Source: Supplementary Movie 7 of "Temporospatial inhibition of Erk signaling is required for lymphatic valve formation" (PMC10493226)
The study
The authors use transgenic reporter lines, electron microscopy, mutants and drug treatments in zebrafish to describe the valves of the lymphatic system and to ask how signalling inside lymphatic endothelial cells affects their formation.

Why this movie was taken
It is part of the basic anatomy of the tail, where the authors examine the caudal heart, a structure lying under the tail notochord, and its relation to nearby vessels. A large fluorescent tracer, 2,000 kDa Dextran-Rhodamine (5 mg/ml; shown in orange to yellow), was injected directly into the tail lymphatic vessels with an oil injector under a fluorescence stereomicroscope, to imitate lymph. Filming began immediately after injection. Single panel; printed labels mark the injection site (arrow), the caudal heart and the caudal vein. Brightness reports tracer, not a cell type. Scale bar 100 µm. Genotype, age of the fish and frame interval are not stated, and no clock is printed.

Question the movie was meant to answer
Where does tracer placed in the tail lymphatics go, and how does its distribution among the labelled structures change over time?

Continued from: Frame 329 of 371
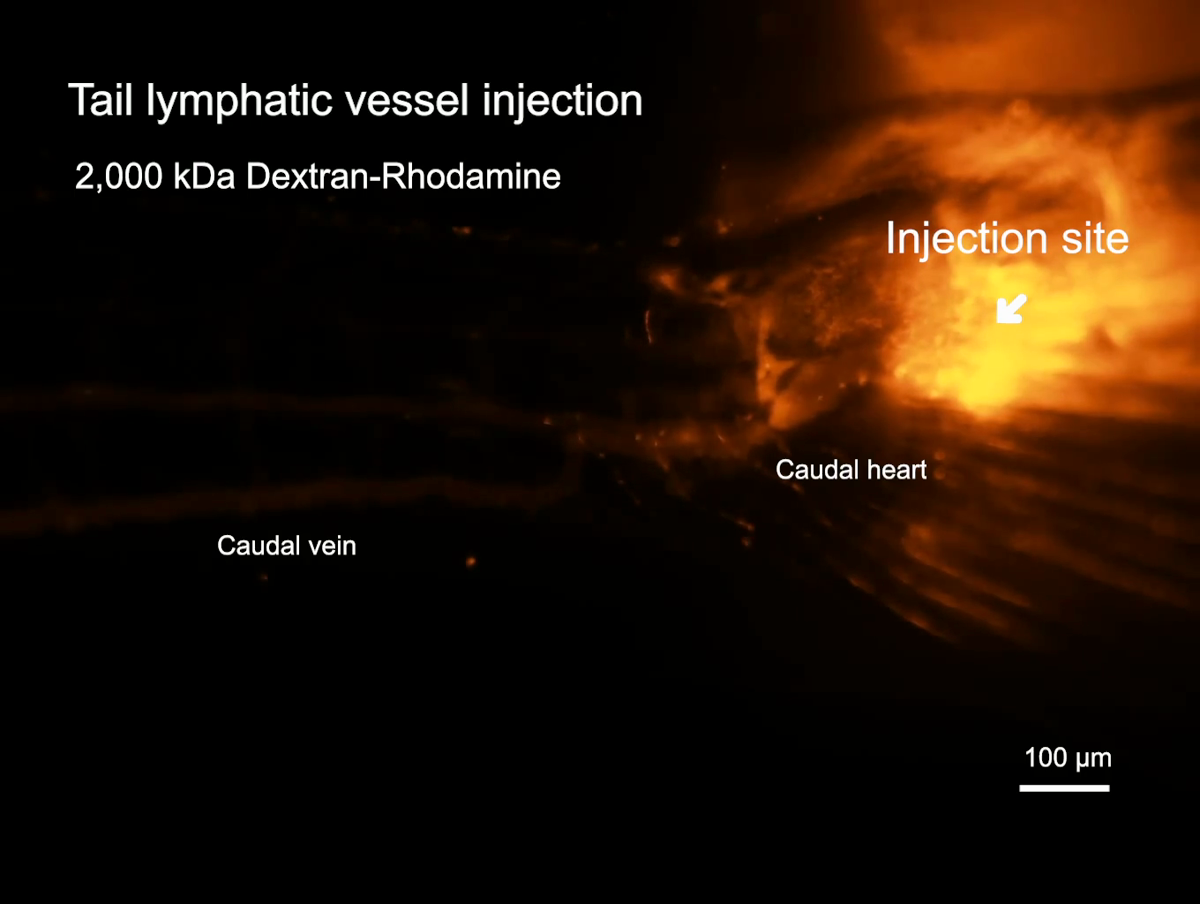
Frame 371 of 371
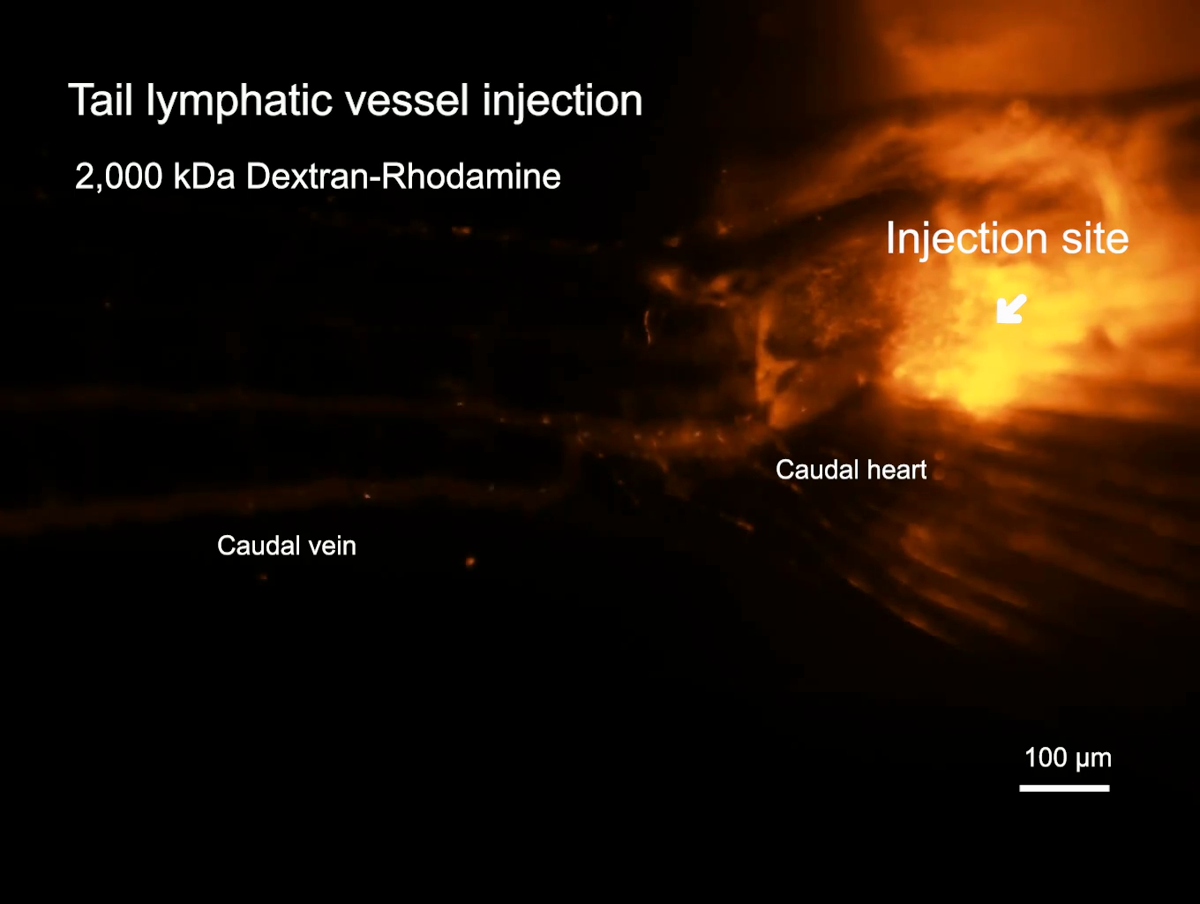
The caudal heart ends the movie still emptying, and clearance has now reached its venous end, which fades and looks narrower while the injection-facing half stays dim. This last stretch held tracer longest, so the whole sequence fits displacement from the periphery toward the vein, interrupted by one further bolus. The two particles complete the picture: the leading one reaches the venous end and is lost from view near frame 350, and the second follows in steps and is approaching it at the last frame, while the spot at the entrance stays put.

Just beyond the outlet the vein segment carries a few spots, some apparently stuck, and farther on particles travel trunkward with the blood. Faint output pulses persist about every 11 frames. The notochord-facing lobe now fades too, while its strand stays better labelled, so that branch still exchanges slowly.

Overall, the movie supports an open, pulsatile route from tail lymphatics through the caudal heart into the caudal vein, with most dextran left near the injection site. It does not show contraction of the chamber wall or valve leaflets, and injection pressure may have started the flow.

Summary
In this zebrafish tail, injected lymphatics drain in pulses through the caudal heart, a chamber under the notochord, into the caudal vein, which carries tracer trunkward. No clock is printed, so times are frame numbers. At frame 1, the 2,000 kDa dextran already fills the chamber and labels the vein, so first filling was missed. From the start, slugs of tracer leave the chamber's outlet every 6 to 11 frames and travel along the vein at about 40 µm per frame; they weaken as the chamber empties. The chamber clears from its injection-facing end, and the vein fades strongly by frame 188. A second bolus crosses the chamber from periphery to vein between about frames 190 and 250; the venous end dims last. Particles followed through the chamber (frames 96 to 127 and 294 to 371) move toward the vein, the later ones in steps matching the vein's pulses. A notochord-facing lobe fills by frame 94 and continues into a narrow strand by frame 282. The caudal artery gains faint label early and carries particles tailward. Tissue spots keep their signal, favouring washout over bleaching.

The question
The movie answers this largely. Tracer passes from the injected region through the caudal heart into the caudal vein: labelled slugs can be followed leaving the outlet (frames 18 to 33), a bolus and individual particles cross the chamber in the same direction, and the vein carries them trunkward. This supports an open connection from lymphatic to blood vessels with one-way net flow. Over time the chamber and vein lose tracer while most dextran remains near the injection site, and the chamber's venous end fades last (frame 371). Initial filling is not shown, because the path was loaded before the first frame, and injection pressure, or accidental entry into a blood vessel, could have contributed. Output is clearly intermittent, but contraction of the chamber wall, valve leaflets and prevention of backflow are not resolved.

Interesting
First, output is pulsed, and two chamber particles surge together, with the vein brightening a frame or two later (frames 294 to 350). I am confident of the rhythm, but not of its source: the chamber may contract, or the circulation may drive a gated junction. In reporter fish from the same study a lymphovenous valve sits at this junction. Fast imaging of wall and valve together with the body heart's beat, including valve mutants, would test it.

Second, the chamber's notochord-facing lobe fills as the sac clears, and label then advances outward into a strand (frames 94 to 282). I am moderately sure it is a vessel, probably a lymphatic branch, filled from the chamber; injection pressure may have reversed its normal flow. Lymphatic and blood endothelial reporters with tracked beads at low injection pressure would test this.

Third, the vessel parallel to the vein gains label by frame 94 while the vein fades, and its particles run tailward. I am fairly confident it is the caudal artery receiving recirculated dextran; an arterial reporter and filming from before injection would test it.

